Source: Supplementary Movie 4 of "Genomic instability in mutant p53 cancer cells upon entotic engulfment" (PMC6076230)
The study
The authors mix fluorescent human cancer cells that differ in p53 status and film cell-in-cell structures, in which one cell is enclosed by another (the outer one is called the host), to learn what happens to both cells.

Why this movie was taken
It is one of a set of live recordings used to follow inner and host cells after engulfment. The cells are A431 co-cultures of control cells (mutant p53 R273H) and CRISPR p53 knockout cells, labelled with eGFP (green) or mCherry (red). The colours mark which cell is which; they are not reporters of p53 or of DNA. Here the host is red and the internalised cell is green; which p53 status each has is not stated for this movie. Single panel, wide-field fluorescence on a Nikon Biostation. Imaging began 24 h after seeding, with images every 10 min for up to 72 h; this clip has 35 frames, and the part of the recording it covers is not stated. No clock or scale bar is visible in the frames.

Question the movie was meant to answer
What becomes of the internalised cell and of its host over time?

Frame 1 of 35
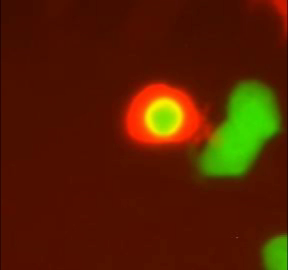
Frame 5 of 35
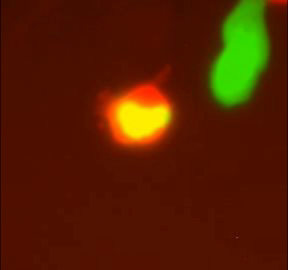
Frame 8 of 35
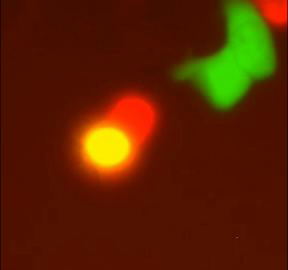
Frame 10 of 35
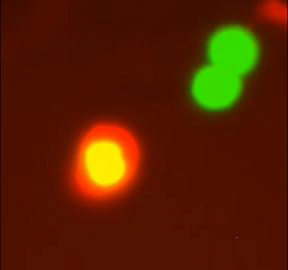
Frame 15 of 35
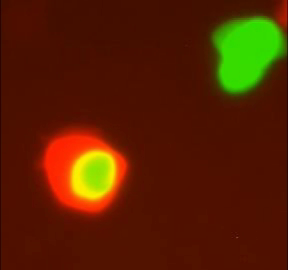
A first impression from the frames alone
Near-escape reversed: the inner cell drapes round the host body, bulges at its edge, and is fully enclosed again. Seen: the inner cell becomes indented (frame 5), then two eGFP lobes flank the host body (frame 6). One lobe swells into a dome with weak mCherry while the other fades (frame 7). It is then a compact sphere (frame 8) with thick mCherry on all sides by frame 10. mCherry over the inner cell later falls again at the centre (frame 13), which argues against mixing or fusion. Known: inner cells can be released. Inference: the host either held the cell under a stretched layer, or opened and re-engulfed it within a frame or two. A recapture cycle would mean enclosure is actively maintained rather than a one-way event. Rolling of a loosely attached pair is the main simpler reading, because the edges also look more blurred here.

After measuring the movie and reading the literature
Inner cell squeezed aside as its host contracts
In one cell-in-cell pair the enclosed cell is squashed to the edge of its host and then becomes a sphere inside it again; the host draws itself in during the same frames, perhaps in a failed division like those the same paper reports in other movies, and nothing shows that the inner cell ever got out.

No test in this movie can show whether the host was in mitosis or whether its cover opened: there is no DNA label, no phase image of these frames and no z-stack. What follows separates what is seen from what is inferred, for one event in one pair.

Seen: the green inner cell is round and enclosed in frames 1-2, indented in 4-5, two-lobed in 6, a dome at the host's edge in 7, and a compact sphere within the red signal from 8. Eccentricity peaks at 0.86; the share of its surroundings filled by host signal falls from 0.99 to 0.49 and returns to 1.00. The host changes at the same time: its core shrinks by 19%, its edge blurs and its haze rises while the neighbour stays sharp, it is bilobed at frame 8, and it respreads from frame 11 as one body.

The near-escape reading is not supported. Red over the dome (123-136) equals red over the inner cell when plainly enclosed (118-140), and saturation hides cover thickness.

The other movies suggest a simpler account. Five host-rounding episodes with a cell inside could be counted in Movies 6-9. The inner cell was at the host's edge in 5 of 5 by eye, became clearly more elongated in 3 of 5, and ended enclosed in a surviving host in 3 of 5; two hosts died. The closest match is Movie 9, where the inner cell bends into a C (eccentricity 0.91) and is round again one frame later; the authors call this a failed host division and print it with phase contrast and nuclear overlay. Only this 1 of 5 movies shows the same bent shape. Movie 7's inner cell was displaced but not bent.

Several measurements go against a clean mitosis in the main movie. The host outline does not become more circular (0.78-0.87), green bleed-through gives no sign of thickening at frames 8-9, and the episode lasts longer than neighbours' mitoses. I therefore put host contraction in some form at about 0.75, and failed mitosis specifically at about 0.5. Opening and recapture remains possible at about 0.1.

The paper describes Movie 4 only as division of the inner cell, and its panels appear to start after this episode. It does report and count the same kind of host event. Related work describes retention and expulsion of inner cells during host mitosis and division failure of outer cells. What is left as new is one unremarked episode of a known kind.

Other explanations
(1) Host contracts, lifts or tilts without mitosis: fits haze, blur, low circularity and flat bleed-through; pure tilting alone does not bend the inner cell into two lobes. About 0.25 (contained in the 0.75 above). (2) Loose pair rolling with no real squeeze: about 0.1; the two-lobed shape speaks against it. (3) Partial exit through an opened cover and recapture: coverage falls to 0.49, but the red level cannot tell; about 0.1. (4) Inner cell's own motility pushing out: about 0.05. (5) Focus jump or splice: rejected, neighbour stays sharp and frame differences are even.

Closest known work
Nearest: PMC6076230 (source, opened): same cells, same bent inner cell during a failed host division in Movie 9 and Fig. 3f; differs in that Movie 4 is not read this way and mitosis is unproven there. PMC9816111 (opened, passages): in mouse cortical progenitors, cells inside dividing hosts are retained in 57% and expelled in 19% of CIC structures, with longer mitosis and cytokinesis defects; no return after partial exit in passages read. PMC5505699 (opened, passages): mitosis-driven entosis, outer cells prone to division failure. PMC5624876 (opened, passages): A431 and MCF7 entosis stages; 4 of 13 MCF7 inner cells exited. Left as new: only that Movie 4 contains one further, unremarked episode of this kind.

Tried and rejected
Weak red over the dome as a test of opening: same as over an enclosed cell. Integrated mCherry as thickness: saturated. Green bleed-through as an unsaturated thickness proxy: no rise at f8-9, no known mitosis of this host to validate it, so a null that lowers but does not settle the mitosis reading. Circularity: no rise; the f16 and f24-31 values are affected by the segmentation of the core. Coverage in Movie 9: not discriminating. Movie 8 tracking before f9 followed another object, and the a check jump at f37 is the initial seed; both discarded.

